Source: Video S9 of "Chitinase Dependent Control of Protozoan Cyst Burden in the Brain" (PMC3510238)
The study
The authors study how macrophages interact with the tissue cysts that the parasite Toxoplasma gondii forms in the mouse brain, and test the effect of macrophage activation state and of chitinase, an enzyme that acts on chitin, a component of the cyst wall.

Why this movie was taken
It is one of a set comparing macrophages given different treatments. Bone marrow-derived macrophages from wild-type mice were pre-treated with IL-4 (a cytokine used to induce alternative activation) and cultured with cysts isolated from brains of mice infected with the Me49 strain, in a 96-well plate at 37°C, 5% CO2. Single greyscale transmitted-light view; no fluorescent marker is mentioned in the caption or evident in the frames. Images were taken every 10 min; the caption says 16 h, but the file has 68 frames (about 11 h at that interval), so the exact span is uncertain. No clock, labels or scale bar are visible.

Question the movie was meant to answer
How do IL-4-pre-treated macrophages behave around a cyst, and what, if anything, happens to the cyst over the recording?

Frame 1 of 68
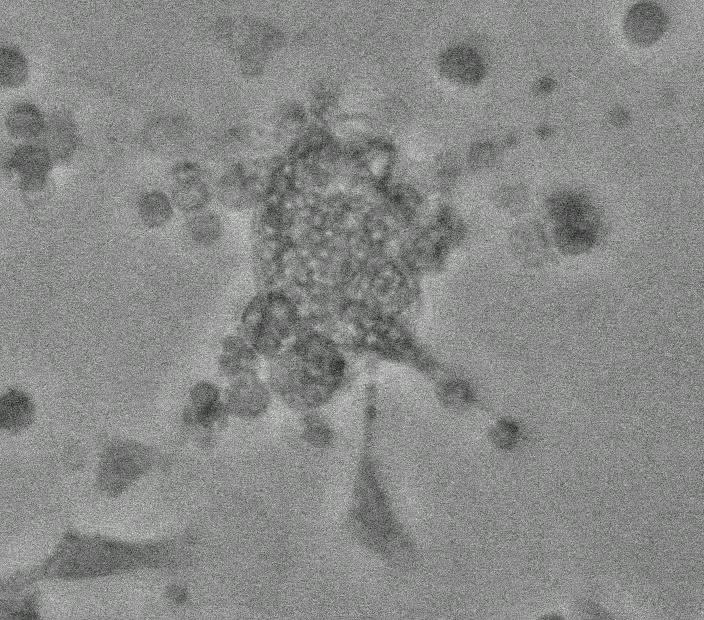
A Toxoplasma tissue cyst is a parasite-modified vacuole packed with slow-growing bradyzoites and enclosed by a glycan-rich wall that chitinase can degrade, although the sensitive component may be an N-acetylglucosamine-bearing glycoprotein and not true chitin [PMC7056803]. In the brain it normally lies inside a neuron; here, isolated cysts are exposed directly to macrophages. Macrophages crawl with actin-driven protrusions, adhere to targets and engulf what they can, but a cyst larger than a single cell would probably need to be attacked collectively or breached from outside. In other work, IL-4 acting through STAT6 induces an alternative programme including arginase-1 and chitinase-like proteins, and in some settings the chitinase AMCase, so the experiment asks whether such cells can damage the wall.

Macrophages already appear to be gathered around a large, densely granular body, probably the cyst, whose packed texture would fit bradyzoites. Its outline is irregular, with vesicle-filled cells apparently pressed against it, and I cannot trace a continuous wall, so some of this mass may be clustered macrophages. A smaller round granular body at its edge could be a swollen macrophage or another cyst. One spindle-shaped cell extends a long, thin process toward the cluster and others are spread on the substrate, while scattered round cells are less adherent or possibly dying. A single frame cannot show recruitment or wall damage.

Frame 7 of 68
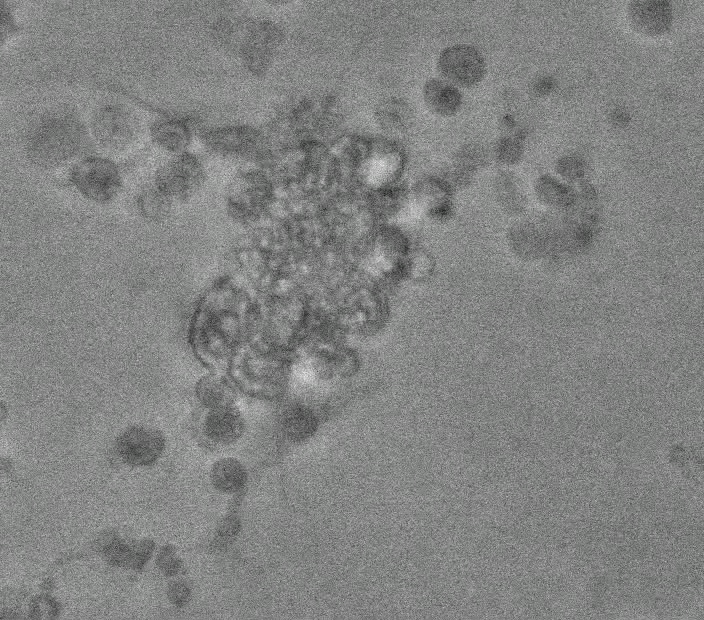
Macrophages are converging on the cluster and pulling it out of shape, which now gives direct evidence of recruitment. Over about an hour at the stated interval, the spindle-shaped cell closes its gap and makes contact. A second cell, from the far side of the substrate, then spreads a broad lamella up to the mass, trailing a long tail, while a third reaches it from the opposite side by a thin process. Directed approach fits chemotaxis toward cyst material or signals from macrophages already attached, though random crawling followed by adhesion could do the same.

The mass changes most late in the interval: the tapered anchor at one corner shortens and disappears as the granular body becomes narrower and oblique, and large, vesicle-filled lobes bulge from the opposite end. Lost anchorage plus actomyosin traction probably drives this. The smaller round body is no longer distinct among those lobes, which favours a macrophage over a second cyst. Granular material persists, and no wall rupture or parasite release can be identified.

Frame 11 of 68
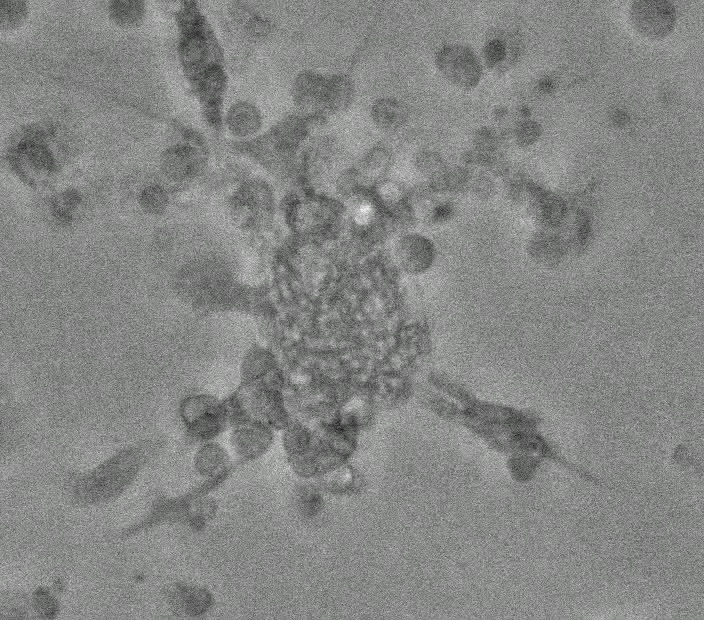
Macrophages are now exchanging with the cluster rather than simply accumulating, each making and breaking its hold within tens of minutes. At one lower corner, a small rounded cell joined to the mass by a thin strand lengthens into a spindle with a long outward process. Its body then moves away, leaving a frayed trailing end and a narrow gap. This looks like a cell pulling itself out by traction on the substrate, while the process below the mass thickens and then draws back into a shorter cell. Another elongated macrophage arrives from above, and a blurred, probably higher-lying cell meets the flank.

The vesicle-filled lobes have broken up into separate rounded cells around a more compact granular core, supporting the view that much of the irregular outline was macrophages. The core shifts and changes shape, probably under uneven pulling, but its granular texture persists. It could be the cyst, though packed macrophages remain possible; no wall breach or parasite release is identifiable.

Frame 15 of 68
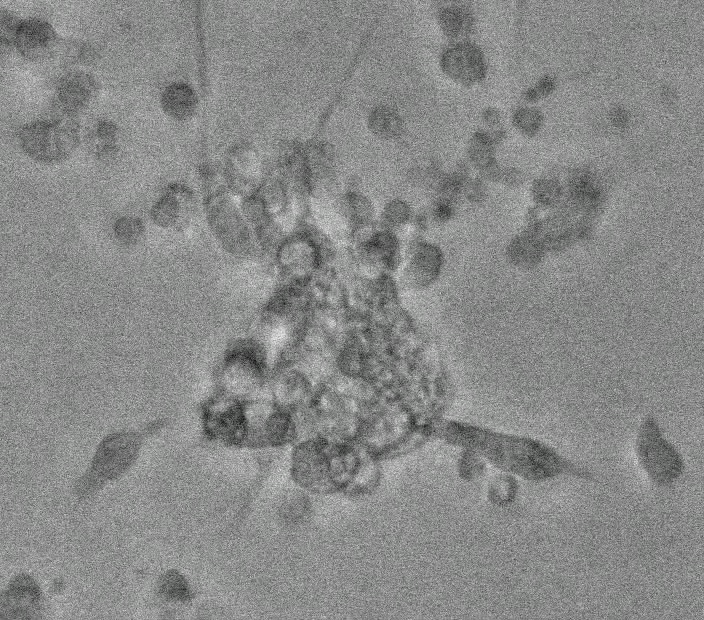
The granular body collapses inward as the cluster reorganises into an open, tripod-like aggregate held under tension. The sharpest change comes within one frame, near 2 h at the stated interval: the body narrows from roughly three to two widths of a free round cell, and pale spaces and clear-centred, rounded cells appear around it. Just before, a smooth dark margin borders it along both flanks; afterwards, thin dark outlines stand off from the shrunken core with pale material between. Contents drawing away from a cyst envelope, or leaving it, would look like this, but stretched macrophage sheets could draw the same lines, and macrophages pulling apart or rounding up could open the gaps. The granular material then spreads again along one flank while the opposite side stays open, so part of the change is redistribution. No released parasites can be identified.

The macrophage at the lower corner, which I described as pulling free, regains contact and stays as a taut, elongated anchor, so its detachment was temporary. The blurred cell at the opposite flank thins to a strand and disappears from there. The elongated cell above seems to have merged with the upper cluster, leaving a long straight strand, probably a trailing tether. Contact therefore persists while individual attachments turn over.

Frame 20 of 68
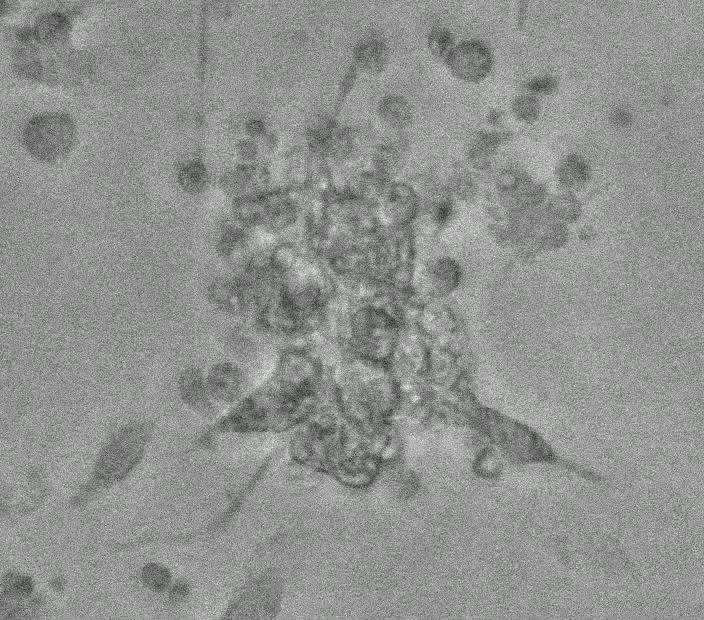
Macrophages are taking over the visible architecture of the cluster: the fairly continuous granular flank gives way, over two to three frames, to a mosaic of rounded, vesicle-filled bodies. The mass also lengthens as it merges with the cells above, one of which appears elongated at the upper edge before becoming indistinguishable from the cluster. Cells probably climb over and push between the granular material, dividing or hiding it. Cyst breakdown and uptake could look similar, but granular patches persist and I see no identifiable wall opening or parasite release.

At the lower corner opposite the persistent spindle-shaped anchor, rounded cells are replaced by a wedge-shaped macrophage with an outward-pointing tip, so traction probably now acts from both sides. A rounded body sits on the far end of the oblique upper strand, making a cell's attached process likelier than the abandoned tail I suggested. Recruitment is not universal: the nearby free spindle cell remains separate.

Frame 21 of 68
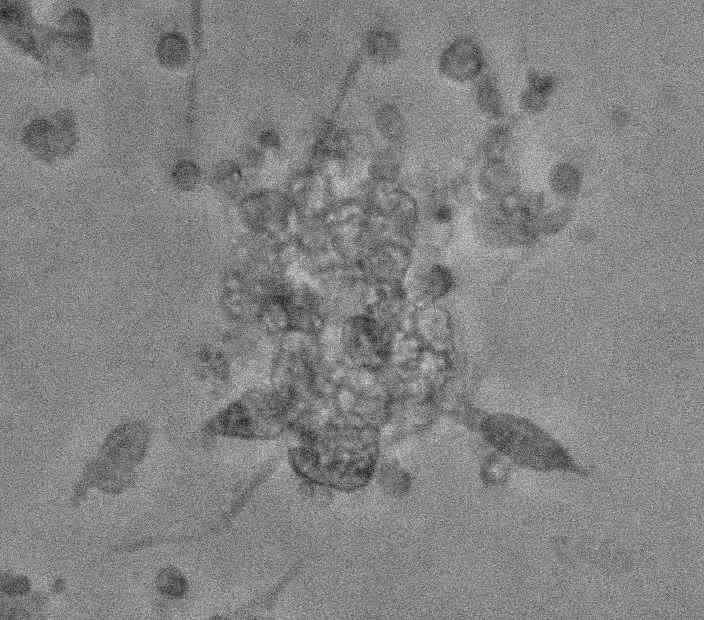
The macrophages are tightening their packing while the aggregate stays tethered to the substrate. In this single interval, the pale gaps through its middle partly close and rounded, vesicle-filled bodies abut more continuously. The lowest lobe becomes a smoother, broad bulge with a dark rim, probably one or more macrophages spreading over their neighbours, though I cannot rule out exposed cyst surface. The dark granular body at the centre persists, and I see no identifiable wall breach or parasite release.

At the corners, the spindle-shaped anchor shifts its body outward and thins its neck to the cluster, while its leading process shortens; the cell is probably pulling its body forward without letting go. The opposite wedge-shaped cell broadens but stays attached. A separate clump beside the cluster also rearranges into a curved chain of cells, so macrophage-to-macrophage adhesion may account for some of the remodelling, independently of cyst damage.

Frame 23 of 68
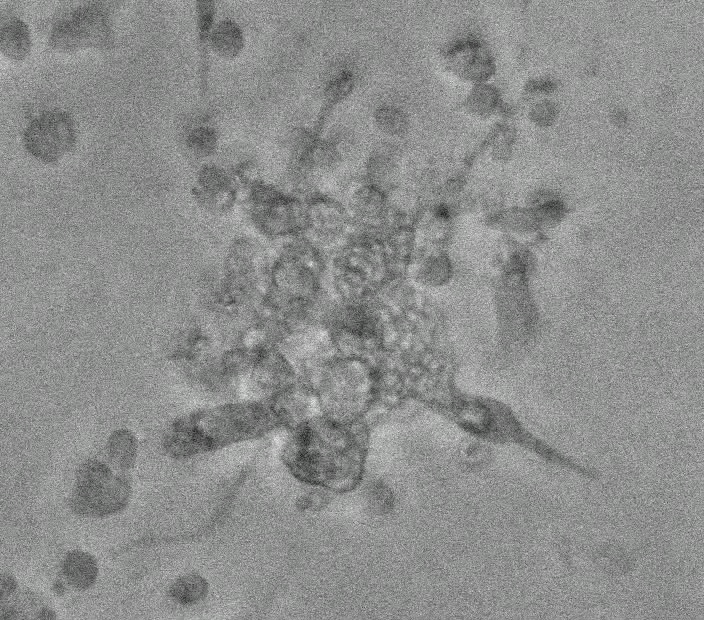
The macrophages are loosening the packing I described last time, without clearly enlarging the aggregate between its anchors. The flank beside the spindle-shaped anchor goes from coarse, rounded lobes to a thinner, foamy sheet of small pale vesicles that joins the anchor's neck. Elsewhere, rounded bodies become individually outlined and a pale gap reopens. Vacuolated macrophages flattening under traction would explain this; dispersal and uptake of cyst contents is possible, but the vesicles cannot be identified as bradyzoites, and no wall breach is visible. The dark central body also becomes less distinct, perhaps covered or out of focus.

The anchor's body now lies nearer the cluster while its outward process lengthens, and a pale, dark-rimmed compartment appears at its neck, probably a large vacuole or phagosome of unknown content. Opposite, the wedge-shaped macrophage stretches outward into a long cylinder, still in contact. The neighbouring curved chain breaks up as one cell spreads alongside the cluster, so adhesion there was temporary too.

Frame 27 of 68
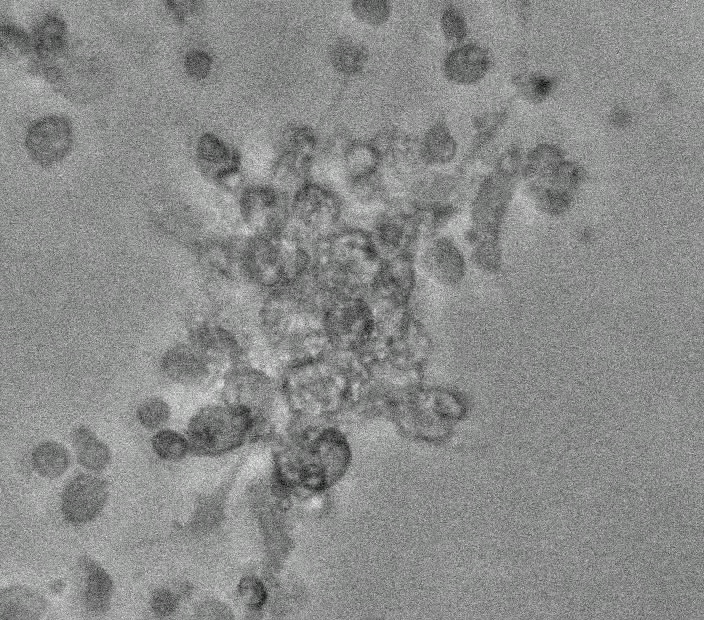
The macrophages are releasing the cluster's lower anchors, so tension that had held it spread is probably falling. The spindle-shaped anchor keeps its thin outward process for most of the interval, then withdraws it within a single frame and rounds up against the mass with its pale, dark-rimmed compartment still inside. Loss of tip adhesion followed by actomyosin recoil would explain this speed. The cylindrical macrophage opposite shortens more gradually, and the smooth lowest lobe contracts to a smaller body containing dark-rimmed rounded structures, which favours vacuolated macrophages over exposed cyst surface.

Recruitment continues: a broad, flat cell advances from below to reach that lobe, while the free cell alongside briefly touches the flank and withdraws.

The dark central body, which I thought was fading, returns as a distinct round granular structure, so it was probably covered or out of focus. It could be a cyst remnant or a loaded macrophage; the foamy vesicles beside it are fewer, but no wall breach or parasite release is identifiable.

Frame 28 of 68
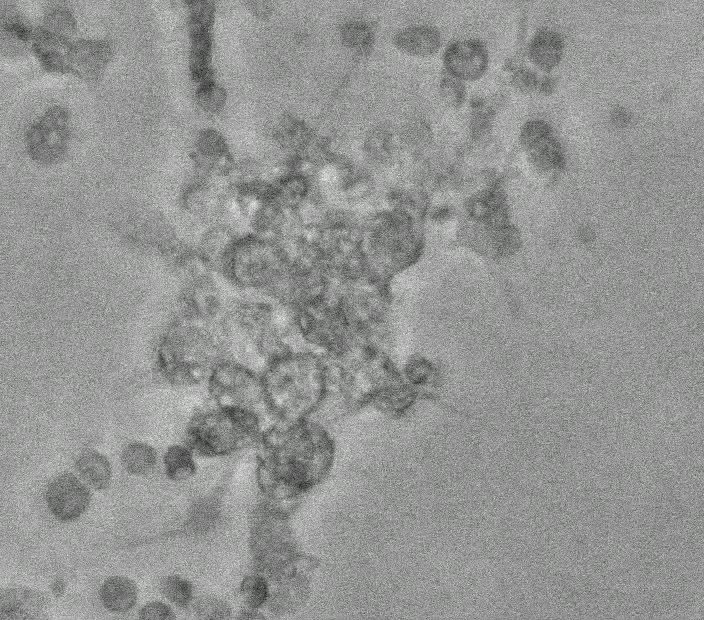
The macrophages continue the contraction that began when the lower anchors let go, and the cluster draws into tighter lobes. The flank above the former spindle-shaped anchor pulls inward to a smooth, concave edge, as a sheet under actomyosin tension would. The anchor itself shrinks to an angular remnant with a small round body and a fine outward process, and its pale compartment can no longer be followed, so I cannot say what became of its contents.

Several rounded bodies with dark rims and vesicle-filled interiors now stand out at the lower edge and in the upper cluster. They are probably swollen, vacuolated macrophages, although a slight focus change could sharpen such rims, and a small cyst could look similar. The central granular body has lost its round outline again, so its reappearance was not stable evidence of an intact cyst. Near the upper edge, a long macrophage process meets a small rounded cell, while the free cell alongside shortens and broadens. I see no identifiable wall breach or parasite release.

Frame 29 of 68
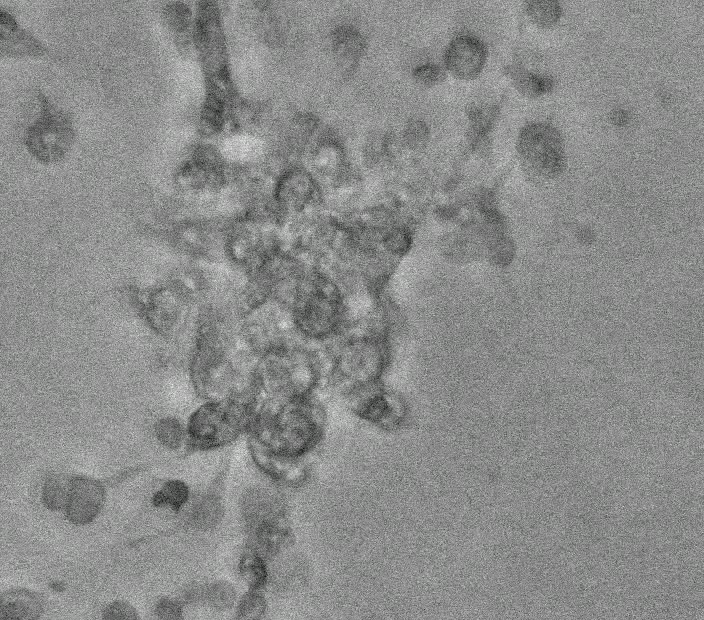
The macrophages keep contracting the aggregate, but the load now passes between cells instead of to the lower anchors. The former spindle-shaped anchor loses its fine process and rounds into a small dark body with a pale rim, still attached. Above it, the concave flank stretches into a narrow strand beside a new pale gap, probably a cell bridge under tension.

The lowest lobe draws up against its neighbours, leaving a thin, dark-rimmed crescent beneath. This is probably a macrophage margin or lamella wrapped around the lobe; a peeled fragment of cyst wall could look similar, but nothing spills from it. On the opposite flank, the vesicle-filled lobe gives way to an elongated cell and a pointed cell lying apart, while the long macrophage above broadens its contact with the cluster.

A compact, round granular body is again distinct at the centre. Its repeated reappearance suggests intermittent covering or focus changes, but does not distinguish a cyst remnant from a loaded macrophage.

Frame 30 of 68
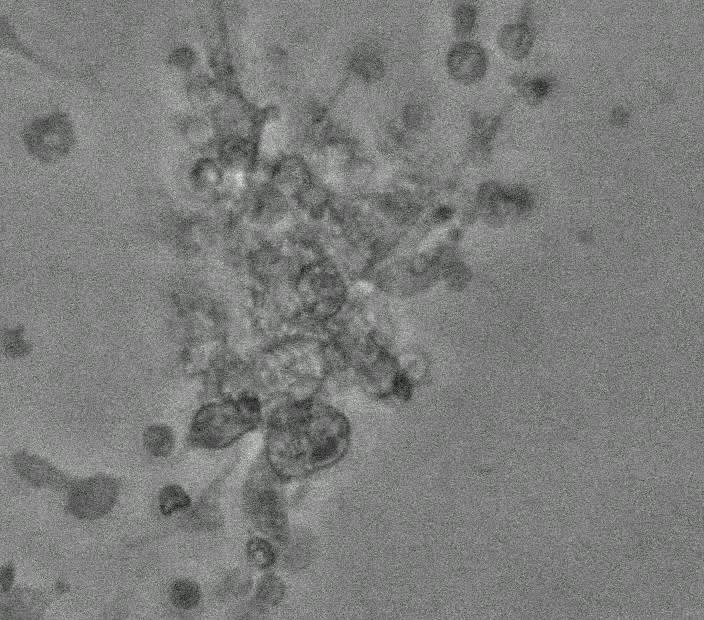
The macrophages are again bringing cell bodies into the cluster while its internal links turn over. The long upper macrophage moves its bulk into the mass, leaving a thin tail behind, as actomyosin contraction from the rear would do. On the opposite flank, the narrow bridge can no longer be traced. The former anchor's dark body is drawn inward, and a nearby macrophage sends a tapered process into the opened notch. The bridge probably let go under tension, though the arriving cell could have displaced it.

The lowest lobe swells into a broad, smooth-rimmed body holding dark inclusions, and the crescent beneath it disappears into that contour. This favours a macrophage margin over peeled cyst wall. The inclusions could be phagocytic, but their contents are unknown. A pale, thin-rimmed bubble beside the former anchor could be a membrane bleb or vacuole.

The central granular body stays round and distinct despite this pulling, without settling whether it is a cyst remnant. No wall breach or parasite release is identifiable.

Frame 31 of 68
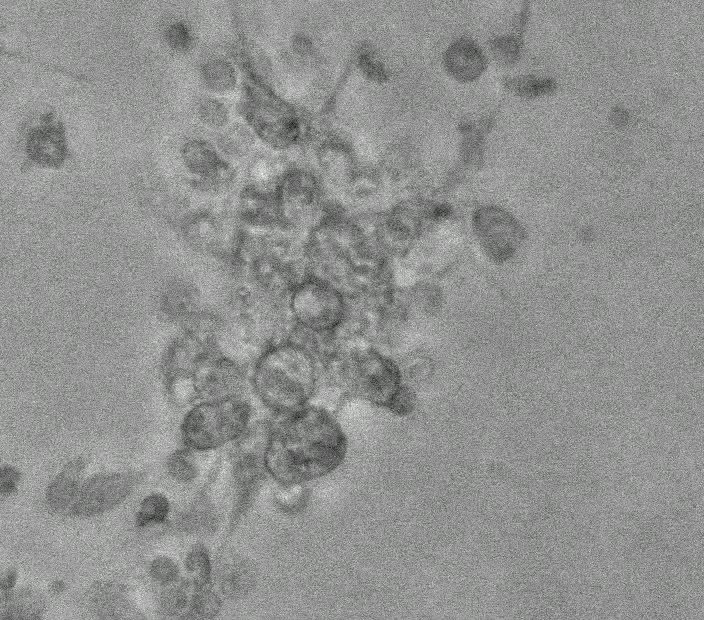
The macrophages are rounding into separate, vacuole-bearing bodies, and the central structure now looks more like one of these than an intact cyst. Its granular interior gives way within one interval to a large pale compartment pushed against a dark rim, as a swollen vacuole displacing cytoplasm would produce. Emptying of a small cyst could look similar, and a focus shift may exaggerate the change, since neighbouring rims sharpen too. A second round, rimmed body stands out just below it. No parasites are seen escaping.

Attachments keep turning over. The tapered macrophage that had entered the flank notch is gone from there, leaving a pale gap and a faint rounded body, so its hold was brief. The long upper macrophage, which I described as moving into the mass, is now a distinct teardrop at its edge with its tail still stretched outward. The lowest lobe keeps its dark inclusions but compacts, and a pale, bleb-like bulge appears beneath it. The cell below narrows to a thin process.

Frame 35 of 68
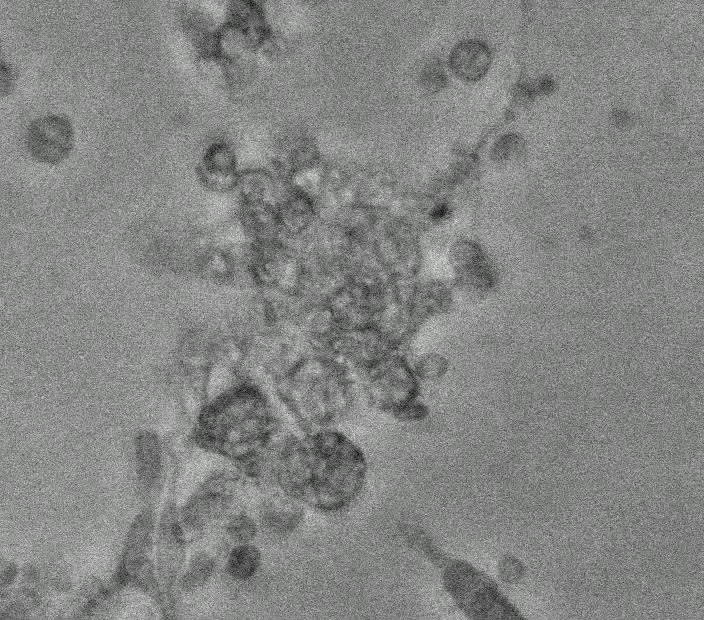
The macrophages are swapping their outer holds while the granular core stays together. The long upper macrophage backs away, then stretches a taut process down to the cluster again; by the end that link is gone and a dark clump lies apart above, perhaps including it after recoil. Meanwhile, a new spindle-shaped macrophage appears from below and points a thin process toward the cluster, still short of contact, while elongated cells gather at the opposite lower corner. The free cell beside the upper flank moves closer.

The lower lobes are vacuole-rich cells being pulled into new shapes: one broadens into an angular, dark-rimmed body, and the lowest resolves into a paler and a darker granular part, probably two overlapping macrophages.

The central pale compartment disappears within one frame and granular material occupies its place, so it was not stable evidence of swelling or emptying. The rimmed body below it persists but looks more granular; it could be a loaded macrophage or a small cyst. No wall breach or parasite release is identifiable.

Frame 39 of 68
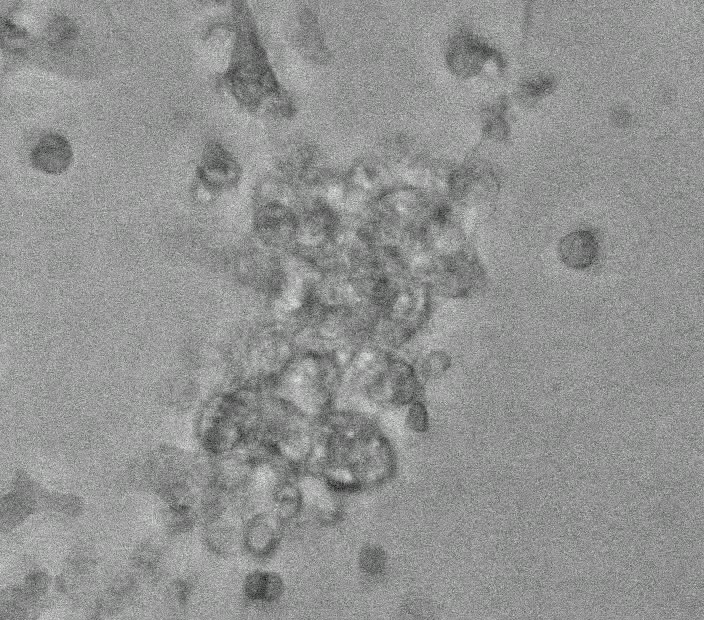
The macrophages are adding cells to the cluster through brief probing and more lasting capture. The spindle-shaped cell from below reaches the lowest lobe with a long process that swells at its tip, then is gone from that side one frame later, so its hold failed or was released. By contrast, the free cell beside the upper flank stretches into a taut wedge, shortens against the mass and stays. Above, the dark clump unfolds into a tapered macrophage pointing at the cluster but still apart, which supports my guess that it held a recoiled cell.

At the lower end, the elongated cells give way to rounded, clear-centred bodies packed beneath the mass. The angular dark lobe loses its outline and blends with its neighbours, while the lobe next to it gains a pale compartment, probably a vacuole. The lowest lobe's two parts now share one rim with a persistent dark crescent, perhaps one macrophage wrapped around another or around engulfed material. The granular core is harder to separate from surrounding cells, and no wall breach or parasite release is identifiable.

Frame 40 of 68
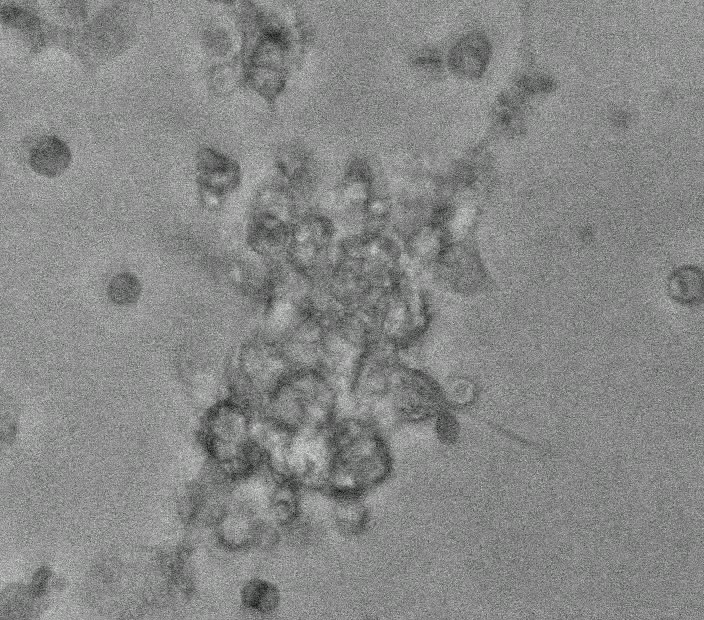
The macrophages are reaching outward again on one flank while others round up. The vesicle-filled cell there stretches away from the mass into an oblique wedge, and a long, hair-thin process now runs from it onto the open substrate. The small dark body and thin-rimmed bubble, probably remnants of the former anchor, shift outward with it. A new protrusion gripping the substrate would explain this, although a tether drawn out behind a departing cell could look the same.

Across the cluster, a lobe that had blended with its neighbours regains a thick dark rim around a paler interior, and the adjacent lobe's pale compartment gives way to greyer, granular content. These probably reflect rounding and vacuole rearrangement, with some focus effect. The lowest lobe keeps its dark crescent, so that contact is comparatively stable. The tapered macrophage above shortens without reaching the cluster, whereas the captured wedge stays attached. A granular central patch remains, but I see no identifiable wall breach or parasite release.

